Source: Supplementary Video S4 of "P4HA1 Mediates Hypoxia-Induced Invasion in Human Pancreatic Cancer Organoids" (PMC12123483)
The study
The authors grow organoids from surgically resected human pancreatic ductal adenocarcinomas, embed them in collagen I gel, and film them in normoxia or hypoxia (1% oxygen). They test what hypoxia and P4HA1, a collagen-modifying enzyme (prolyl 4-hydroxylase subunit alpha 1), do in invasion.

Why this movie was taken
It is part of the knockdown experiments. The organoid carries a lentiviral shRNA against P4HA1 and is kept in hypoxia; Video S3 is the empty-vector control in hypoxia. The patient line (PDO4 or PDO11) and shRNA construct are not stated for this file. Single panel, transmitted light (differential interference contrast, 10× objective, inverted microscope), grey, with no fluorescent marker; the surroundings are collagen I gel. The yellow clock (h:min:s) runs from 0:00:00 to 91:31:35 over 184 frames, about 30 min apart; the methods give 60 min for hypoxia, so the interval is uncertain apart from the clock. Scale bar 200 µm.

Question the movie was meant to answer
How do the shape and outline of a P4HA1-knockdown organoid in hypoxia change over about four days, and does it invade the surrounding collagen, and if so how far?

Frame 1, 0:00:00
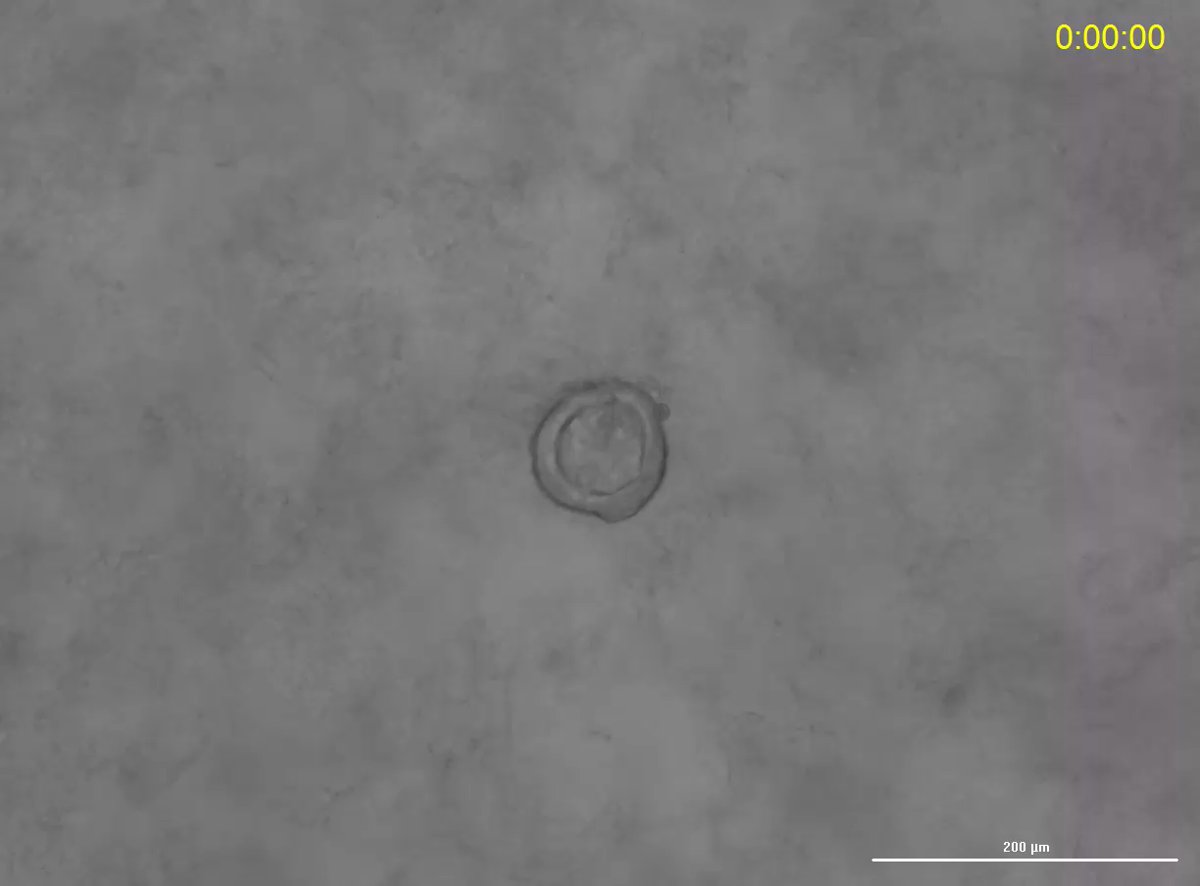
The organoid is a hollow cyst of human pancreatic ductal carcinoma cells: an epithelial wall, one cell layer thick over most of its circumference, encloses a lumen, a remnant of the duct architecture the tumour came from. In such cysts, cells normally hold their apical faces toward the lumen through tight junctions, cling to each other by E-cadherin, and grip the matrix basally through integrins; secreted fluid keeps the lumen open. Invasion requires cells to break that order, extend protrusions into collagen I and pull or digest a path. Hypoxia stabilises HIF-1α, which in other cells induces P4HA1, the enzyme subunit that hydroxylates collagen prolines so the triple helix is stable. Knocking P4HA1 down asks whether hypoxic tumour cells still need it to invade, perhaps because they modify their own collagen.

At the start the organoid is compact and non-invasive. It is about 90 µm across, with a smooth basal outline, a wall roughly 15 µm thick and a clear lumen boundary. The wall thickens into a blunt bulge at one pole, probably a few crowded cells, and a small rounded body sits on the opposite flank, perhaps a shed cell or debris. No protrusion enters the gel. Neither the knockdown nor the oxygen level can be read from this image.

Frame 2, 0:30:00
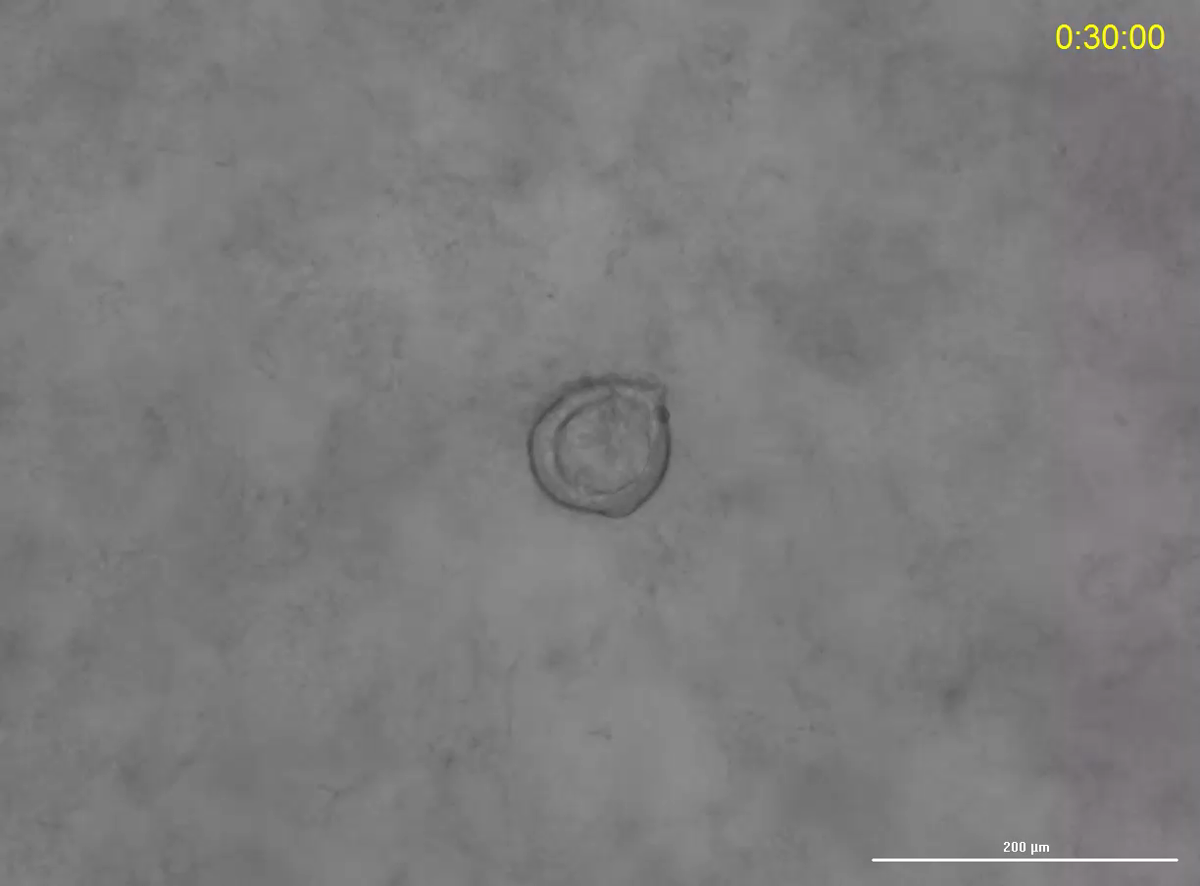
The epithelial wall has started to deform locally, while the cyst as a whole stays closed. Next to the small rounded body, the smooth basal outline has been drawn into a blunt corner reaching roughly 10 µm or less into the collagen. The body itself has hardly moved, but the wall now lies almost flush with it, so that flank probably moved outward to meet it. Half an hour is enough for actin assembly or altered actomyosin tension to reshape a cell's basal side, but too short for growth to explain a corner this local. One or two cells may be extending a protrusion and gripping collagen through integrins; a small focus change could exaggerate it.

At the opposite pole, the bulge is flatter and merges more smoothly with the wall, which suggests its crowded cells are shifting within the epithelium. The lumen persists and no cell has left, so this is early shape change, not established invasion.

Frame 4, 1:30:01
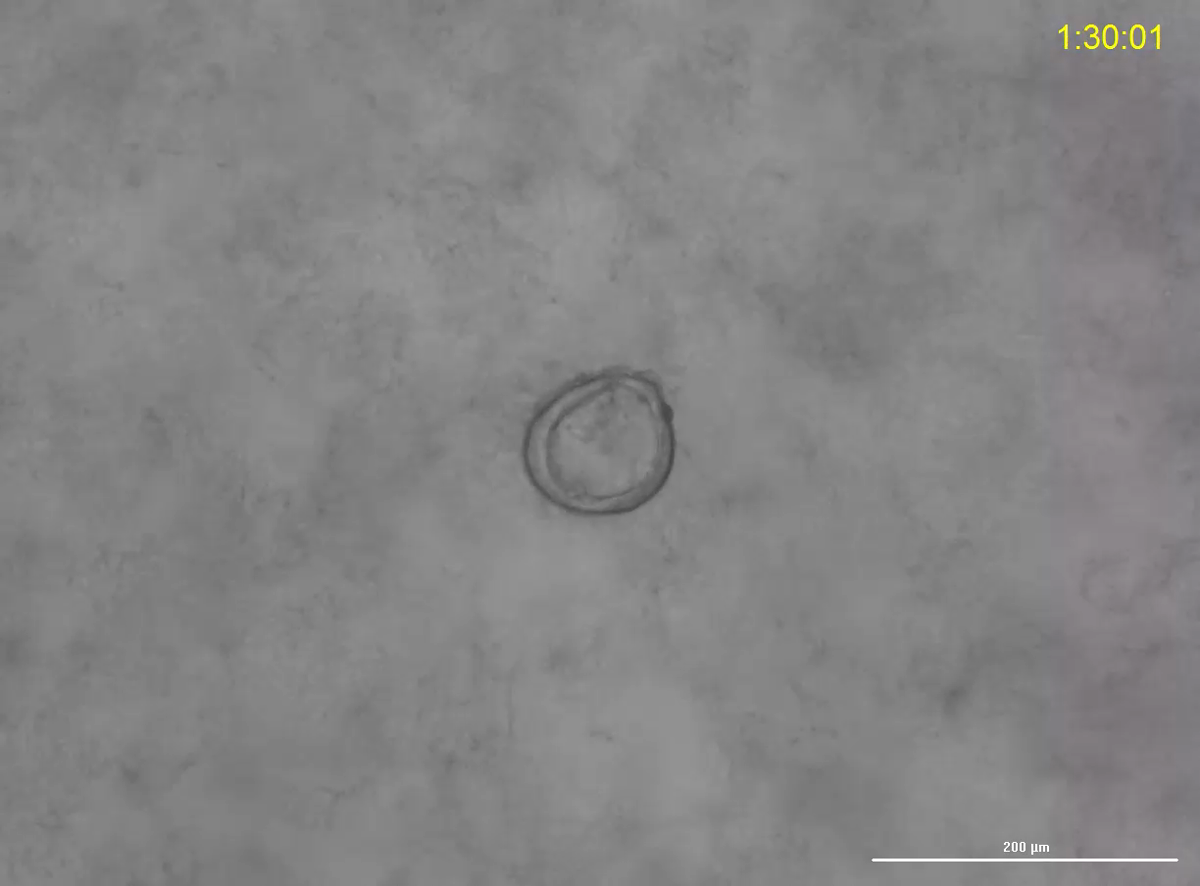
The cyst is rounding up and slightly inflating rather than invading. The wall's blunt corner beside the small dark body is gone by 1:00:00, and the crowded bulge at the opposite pole has spread into an even wall, so the corner I read as a possible protrusion was transient and gained no lasting hold on the collagen.

Meanwhile the cyst widens from about 93 to 99 µm and the lumen enlarges, while the wall thins where the bulge was. This fits fluid entering the lumen: in ductal cysts, ion transport draws water inward, and the pressure stretches the epithelium and smooths out local bumps. Cells spreading within the wall could add to this, and a small rotation or focus change could mimic part of it.

The wall opposite the former bulge keeps a ragged outer edge a few micrometres deep, perhaps short basal protrusions or gathered collagen. No cell has left the closed epithelium.

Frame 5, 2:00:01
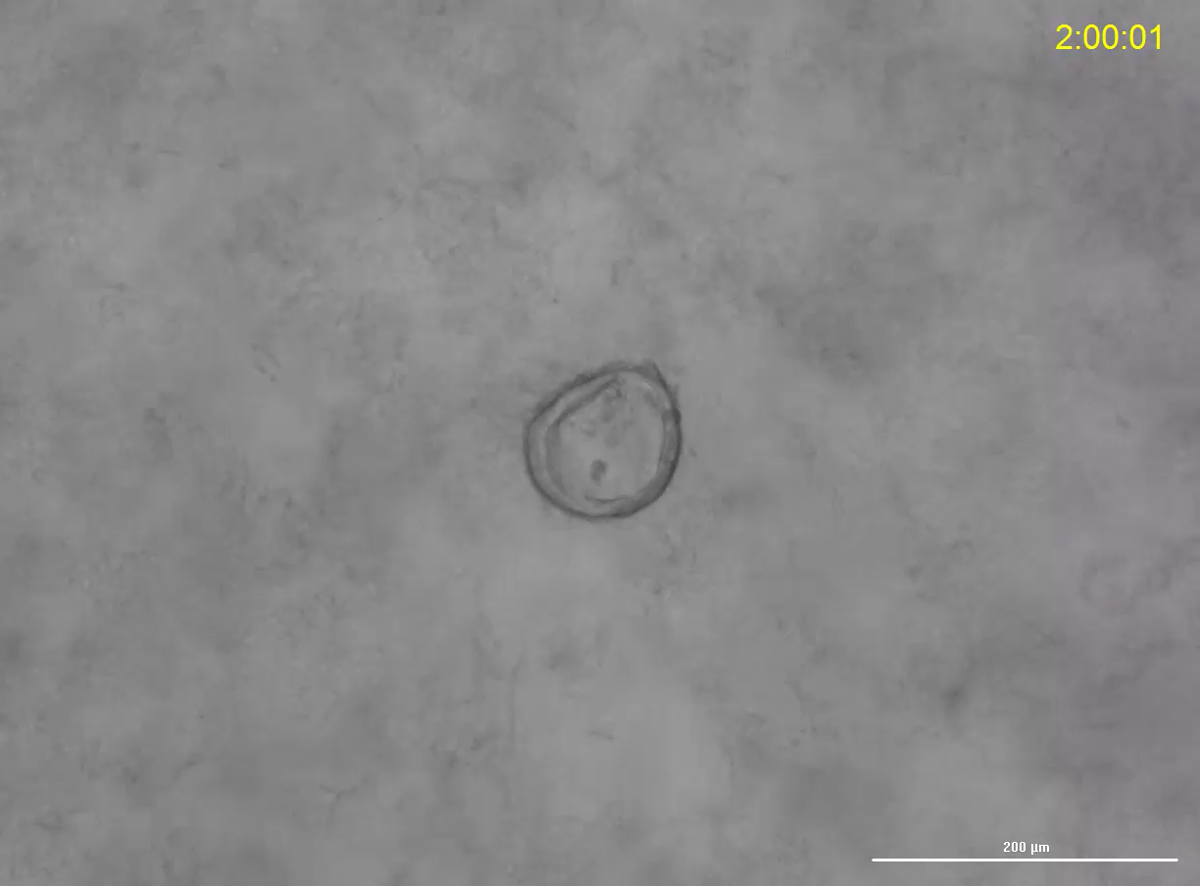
The cyst is still inflating as a closed epithelium: it widens from about 98 to 103 µm and the lumen enlarges with it, roughly a 15% gain in volume if it is near-spherical. That is fast for proliferation in half an hour, so fluid secretion into a sealed lumen remains the likelier driver, with tight junctions evidently holding. The small dark body on the flank travels outward with the wall by about 6 µm, which suggests it is attached to the epithelium or part of it rather than loose debris in the gel.

A dark body about 10–14 µm long now appears in the lumen. It could be a dying cell extruded apically, or existing luminal debris that drifted into focus; no cell is seen leaving the wall.

Near the flank body, the basal outline sharpens into a small corner a few micrometres high, perhaps a protrusion or an adhesion to collagen resisting the expansion. The earlier corner vanished, so this is not yet invasion.

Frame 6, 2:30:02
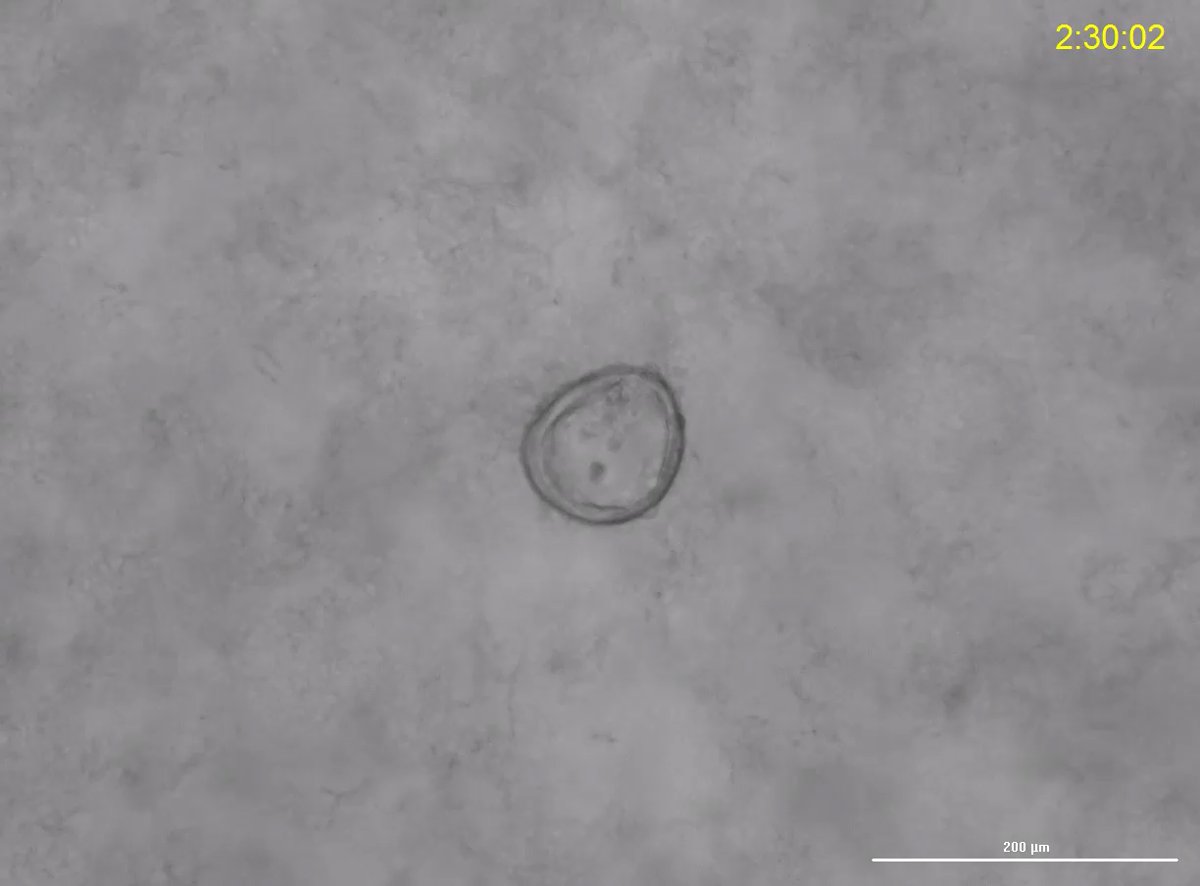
The cyst keeps inflating as a sealed epithelium, probably by continued fluid secretion into the lumen. It widens from about 102 to 107 µm but lengthens little on the other axis, a volume gain of very roughly 5–10% that looks slower than the last step, though the difference is close to measurement error. The wall on the flank opposite the blunt end thins slightly as the lumen enlarges, consistent with cells being stretched rather than added.

The small basal corner near the flank body has flattened into a smooth curve. Like the first, it was short-lived: either a protrusion that retracted, or an adhesion that yielded as the wall expanded. No lasting foothold in the collagen has formed.

The dark body in the lumen stays almost in place with a similar shape, so it is more likely a settled or loosely attached dead cell or debris than freely drifting material. No cell has left the wall.

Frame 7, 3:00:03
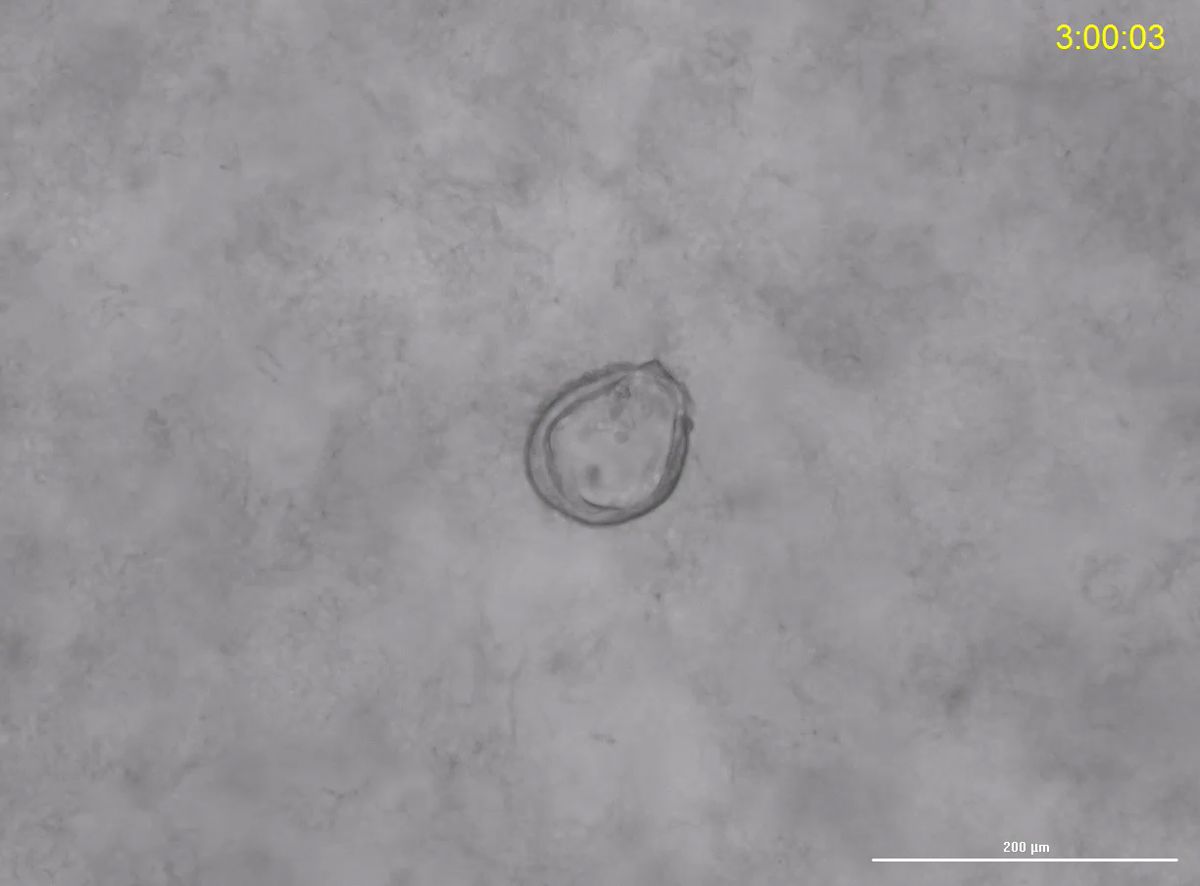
The epithelium has pushed out or been pulled into a sharp basal point while the cyst goes on swelling gently. The point rises about 5–7 µm above the former smooth outline, roughly 50 µm along from the flank body. The wall segment between them steps slightly outward, leaving a notch where it meets the body. Pressure in the lumen tends to round a wall, so a pointed tip suggests local force: probably one or a few cells extending actin-rich protrusions, or a collagen attachment holding a small patch under tension. Slight rotation of the cyst bringing an existing ridge into focus could also contribute.

The cyst widens by about 2 µm and its outline gains about 5% in area, much as in the previous half hour, so fluid secretion probably continues. The gain is one-sided: the flank carrying the body moves outward by about 4 µm while the opposite flank moves inward by about 2 µm, more than the gel itself shifts, indicating a small displacement of the whole cyst. This is the most pointed corner so far, but no cell has detached, and the earlier ones retracted.

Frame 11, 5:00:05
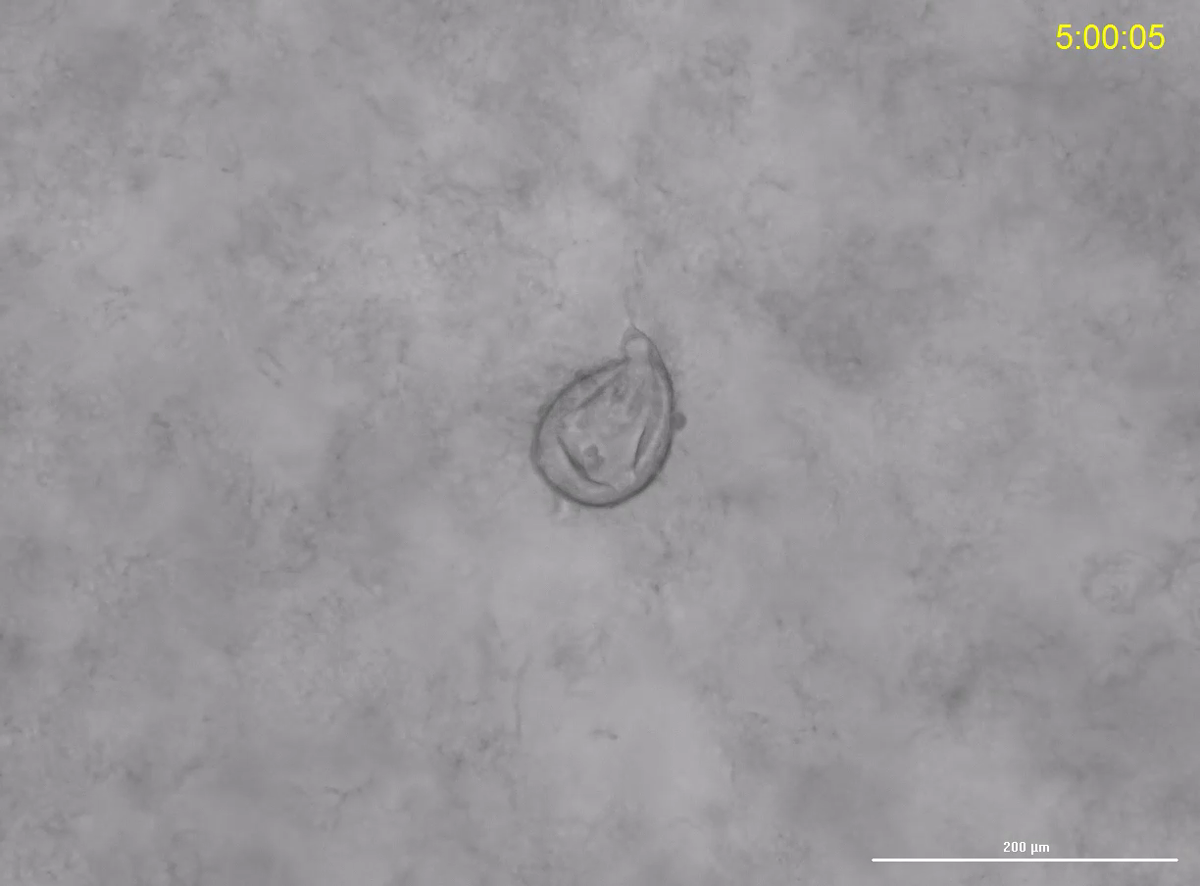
The epithelium has made its first sizeable outgrowth into the collagen, and the cyst has then lost volume abruptly. The sharp point at 3:00:03 was the start of this outgrowth: it lengthens to a tapered tip by 4:00:04, while a thin sheet briefly lifts from the wall beside it, then becomes a blunt, clear bud about 20 µm long and wide, one or a few cells. By 5:00:05 a faint thread reaches roughly 30 µm beyond it, probably a thin actin-based protrusion or a collagen fibre aligned by traction.

The cyst swells until about 4:00:04, has begun to shrink by 4:30:04, and falls to about 94 µm wide by 5:00:05, while its lumen shrinks and becomes angular. Such speed suggests luminal fluid escaping through loosened junctions, possibly at the bud, perhaps with actomyosin contraction squeezing it out; a leak itself is not visible. During this hour the surrounding collagen moves about 1 µm toward the cyst from all sides, so the shrinking wall pulls on the gel it grips. The wall also withdraws from the flank body, which now protrudes on a narrow contact.

Cells can therefore push into the gel despite carrying the P4HA1 shRNA, but the bud remains attached and no cell has detached.

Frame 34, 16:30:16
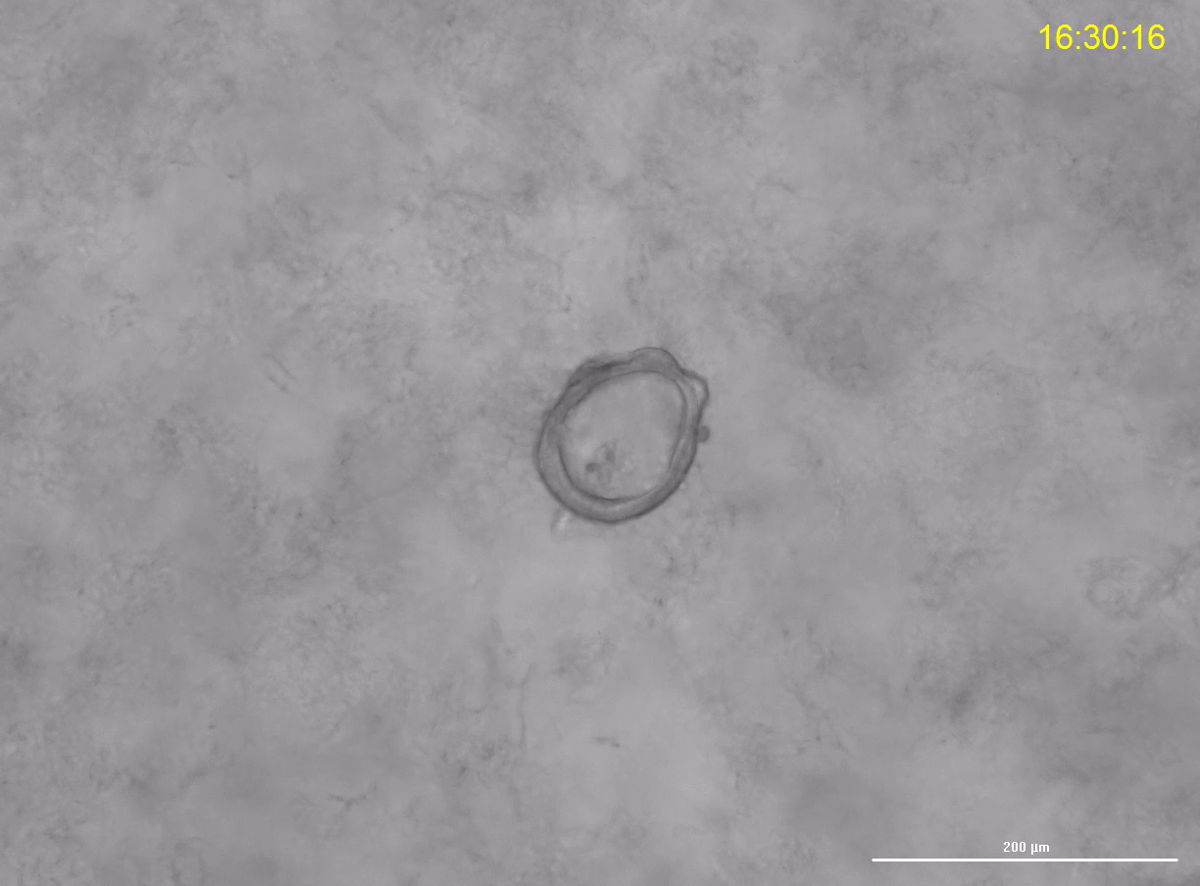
The cyst refills and its wall probes the collagen repeatedly without keeping a foothold. By 7:00:06 the first bud has lost its thread and shortened, and by 9:00:08 it is a low dome in the wall. A neighbouring patch then extends a curved, tapering protrusion of roughly 30 µm, which becomes a stub, rounds into a knob, tapers again by 14:30:14 and is nearly flush now. Such cycles suggest actin-driven extension followed by actomyosin retraction, with cell-cell adhesion holding the cells in the epithelium. A newer angular bulge, about 10 µm deep, has formed near the flank body.

Meanwhile the cyst regains a width of about 107 µm without the bulge, and its folded lumen becomes round. This recovery over hours supports resealed junctions and renewed fluid secretion. Luminal debris gathers near one side between 12:30:12 and 14:30:14, probably shifting as the cavity opens. No cell has detached; whether knockdown limits invasion needs the control.

